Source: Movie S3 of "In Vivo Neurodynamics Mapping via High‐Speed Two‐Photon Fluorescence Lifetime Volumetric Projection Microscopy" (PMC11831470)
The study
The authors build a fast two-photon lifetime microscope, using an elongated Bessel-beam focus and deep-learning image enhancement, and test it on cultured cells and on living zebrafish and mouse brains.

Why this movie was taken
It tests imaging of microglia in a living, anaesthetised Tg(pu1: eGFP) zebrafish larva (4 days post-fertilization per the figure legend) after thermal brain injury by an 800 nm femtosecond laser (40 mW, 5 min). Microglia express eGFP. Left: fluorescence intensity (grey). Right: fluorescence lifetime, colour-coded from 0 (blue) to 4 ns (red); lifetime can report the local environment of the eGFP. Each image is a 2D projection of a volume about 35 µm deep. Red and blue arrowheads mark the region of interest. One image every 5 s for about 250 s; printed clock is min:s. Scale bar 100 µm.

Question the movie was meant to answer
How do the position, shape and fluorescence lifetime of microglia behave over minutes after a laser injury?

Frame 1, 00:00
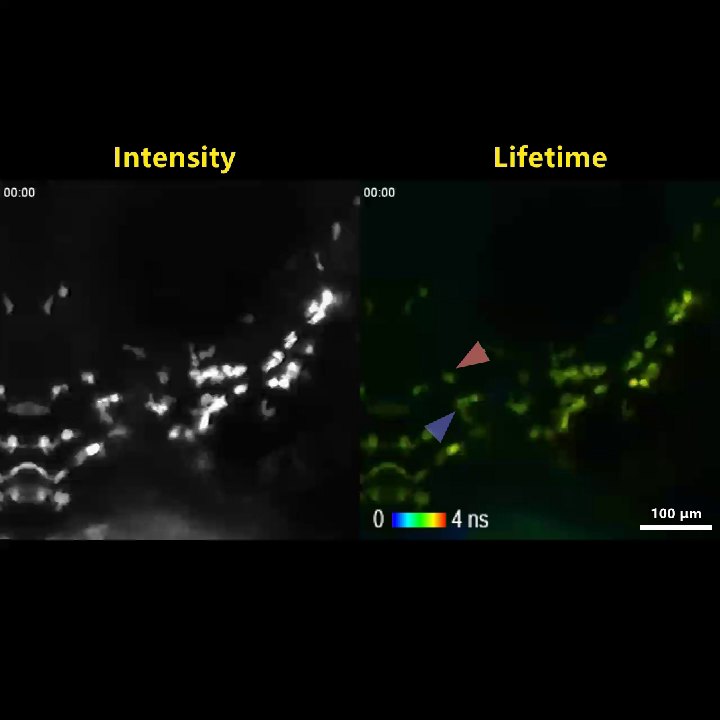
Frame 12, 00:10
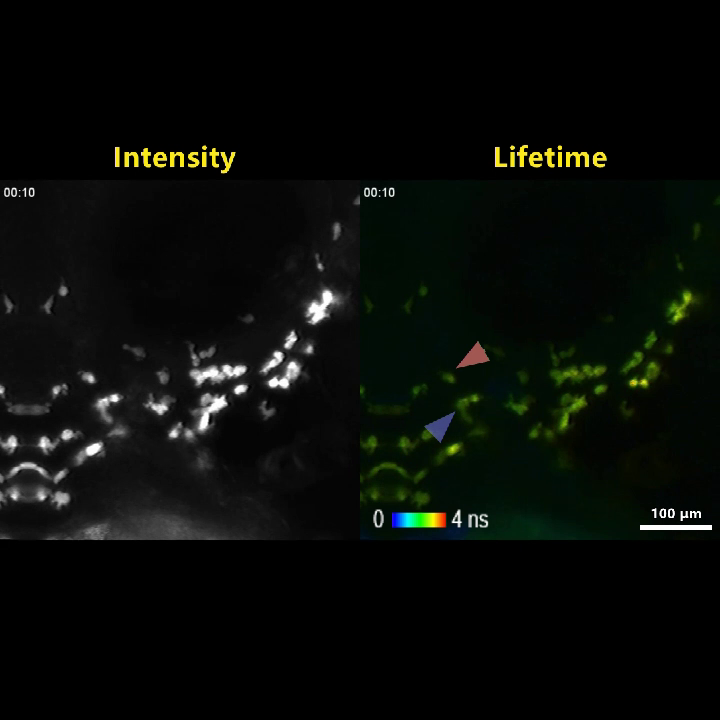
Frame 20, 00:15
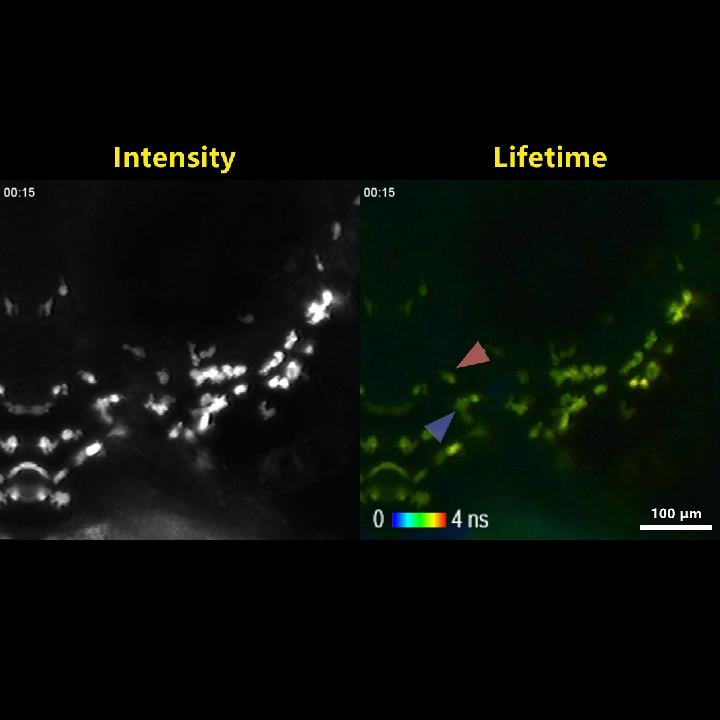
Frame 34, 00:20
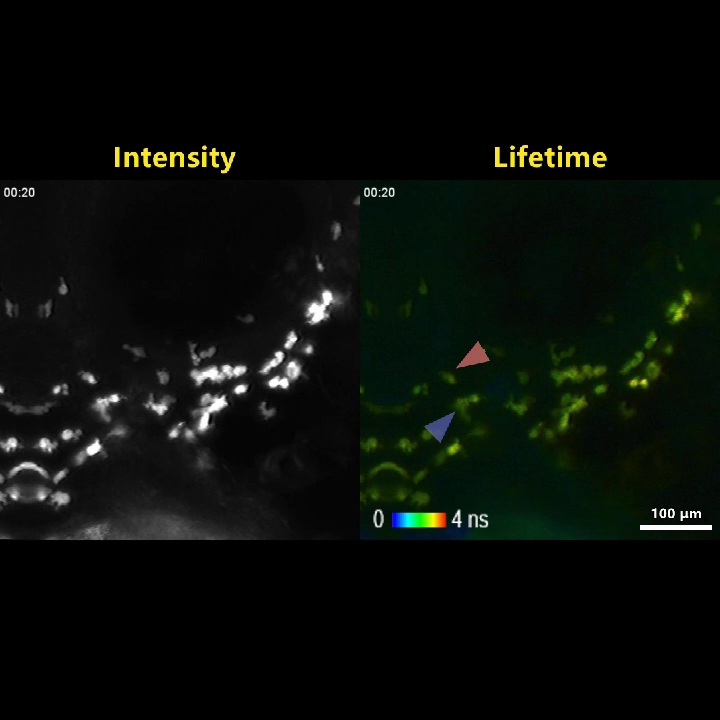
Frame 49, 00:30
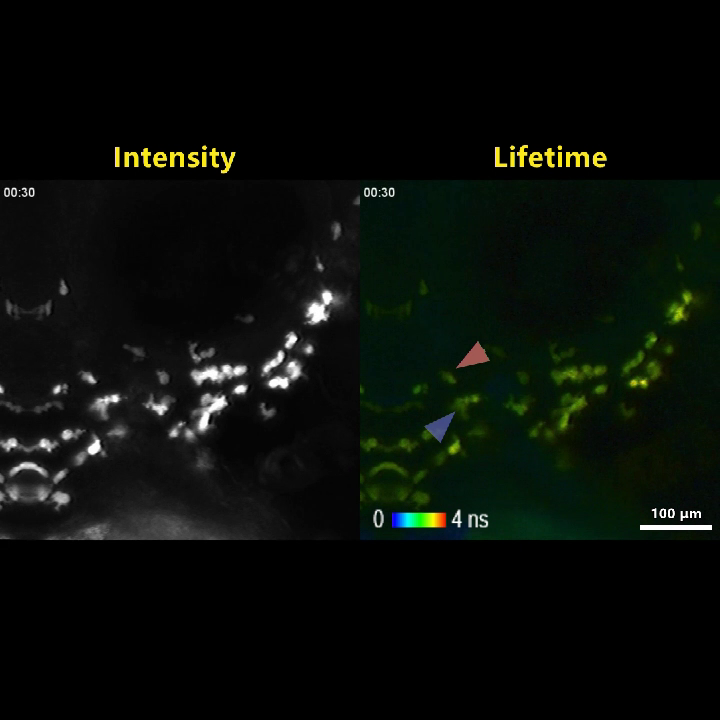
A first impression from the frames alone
The most restless cells border a patch with a lifetime near 1 ns, which could be a lesion. Frames: the patch is present from the first image. The ring-forming cell, the isolated cell and the spiky cell all lie around it and are among the strongest remodellers. The isolated cell's first displacement goes roughly toward the patch, and the spiky cell's long arm grows out along its edge. My notes read these directions as unrelated, but I never measured them relative to the patch. Inference: my notes called it autofluorescence because it precedes all the changes. If this is the injured fish, the injury came before imaging, so that timing does not exclude a lesion. Pigment or another static autofluorescent structure is equally possible, and the isolated cell later spreads sideways, which weakens the idea of attraction.

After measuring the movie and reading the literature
Short-lifetime spot, but in the uninjured control fish
A small, still, cell-free spot with a short fluorescence lifetime does sit among moving microglia, but the movie is almost certainly the uninjured control fish, only one of the three named neighbouring cells is exceptionally restless, and no shared movement toward the spot was detected, so it is most likely background tissue fluorescence and not a wound.

Two limits come first. What makes the patch's light could not be tested from this file, and a weak pull on nearby cells cannot be excluded.

The first reader saw a blue, cell-free patch among active microglia and asked whether it was the laser wound. The patch is real: about 22-31 µm wide, motionless through 50 time steps, with a colour that reads near 1.0-1.3 ns against about 2.4-2.6 ns in cells. Background of equal brightness never reaches its colour. It is not the only such area; another lies at the lower left.

The cell claim holds for one of three named cells. The isolated cell remodels more than any of 400 comparison boxes; the ring-forming cell is moderately active (24% as high) and the spiky cell ordinary (68% as high). As a zone, the surroundings are within chance: 31% of random cell-free centres score as high, although the nearest ring does have the highest binned turnover (0.34).

Direction gives no support but is a weak test. Four of five cells end nearer the patch, only one by more than 2.4 µm, and the ring-forming cell moves 13 µm away. Mean inward movement is 2 µm (p 0.40). The isolated cell approaches for about 150 s, then turns back. A control shows this test would find a shared pull of 15 µm, but not 10 µm or less. My earlier pixel-based direction test failed its control and is withdrawn.

The decisive point is which fish this is. Fig. 4B, labelled post-injury, matches the other zebrafish file, s001, in its three arrowheads, scale bar, colour scale and cell layout; s001 also carries the motion tracks named in the Movie S3 caption. The present file is then Movie S2, the non-injured 3 dpf fish. This is inference by matching, at about 97%; the supplied label is probably wrong. Consistently, turnover in s001 is two to four times higher, though that is one fish each in different fields. An uninjured fish meets the first reader's own refutation criterion.

The likely source is tissue or background fluorescence; pigment, an anatomical space and lifetime bias remain open. The paper's pre-injury still of another fish also contains blue tissue. Movement without injury is expected: the authors report it, and resting zebrafish microglia were known to be dynamic (PMC4553390).

One caution for users: the leftmost 55 pixels are a mirror fold that duplicates cells. The finding is best treated as ordinary surveillance beside an unexplained background feature, in one fish. It is not evidence about injury.

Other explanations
Laser lesion attracting microglia: about 2%. For: isolated cell very restless (0 of 400 boxes as high) and inward for 150 s; 4 of 5 cells end nearer. Against: file matches the uninjured movie; ring cell leaves; no shared pull.
Residual pigment or other chromatophore: about 25%, inside the preferred reading. For: static, short lifetime, cell-free. Against: raised in PTU, though pigment cells can remain in PTU-treated eyes; no pigment-cell shape seen. Untested.
Anatomical space or structure with its own signal (ventricle, sinus, epithelium): about 30%, inside the preferred reading. Would explain bordering cells without attraction. Untested.
Lifetime bias from weak signal, uneven background or network enhancement: about 15%. For: weak signal; the authors acknowledge network risks. Against: stable, and far outside intensity-matched background.
Imaging or handling damage unrelated to the injury laser: about 3%. Against: unchanged from the first frame, no convergence detected. Untested directly.

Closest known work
Nearest opened: PMC4553390 (passages). Same: uninjured larval zebrafish microglia are already highly dynamic (about 30% patrol, 1.5 µm/min); after laser ablation they move to the site (2.7 µm/min). Differs: spinal cord, real ablation, no lifetime. What is left as new here: only an unexplained static patch, not a behaviour.
PMC11831470 (source, opened): same movie, reports surveying microglia without injury, does not mention the patch in what I read.
PMC11487088 (opened, passages): microglia accumulate at larval brain wounds from 2 h, not without injury. No FLIM.
PMC12376317 (opened, passages): pigment cells remain in PTU-treated larval eyes. No microglia lifetime.
Not opened, abstracts only: PMC6685703 (injury directs processes), PMC11708769 (FLIM separates GFP from autofluorescence, C. elegans), PMC8871371 (coenzyme FLIM at zebrafish wounds).

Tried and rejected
Withdrawn: the radial gained-minus-lost pixel test (observed -2.2 px, 27% of random centres as inward). A synthetic pull of up to 22 µm did not move it out of the null, so it has no power and proves nothing either way. My earlier control for it, centred on the arrowhead coalescence, had also failed.
Replaced by cell-centroid projection on 5 cells: detects a 3 µm pull on frozen cells (p 0.0003), but on real motion only 15 µm (p 0.03), not 10 (0.07), 6 (0.19) or 3 (0.29).
Object-level turnover merged the ring cell with neighbours; redone in boxes.
Rejected: dim background alone, drift or changing display, the left mirror fold (axis x=27.5 px, correlation 0.96-0.98; stops at about 55 px, patch at 140). First colour-bar reading used wrong rows, redone.

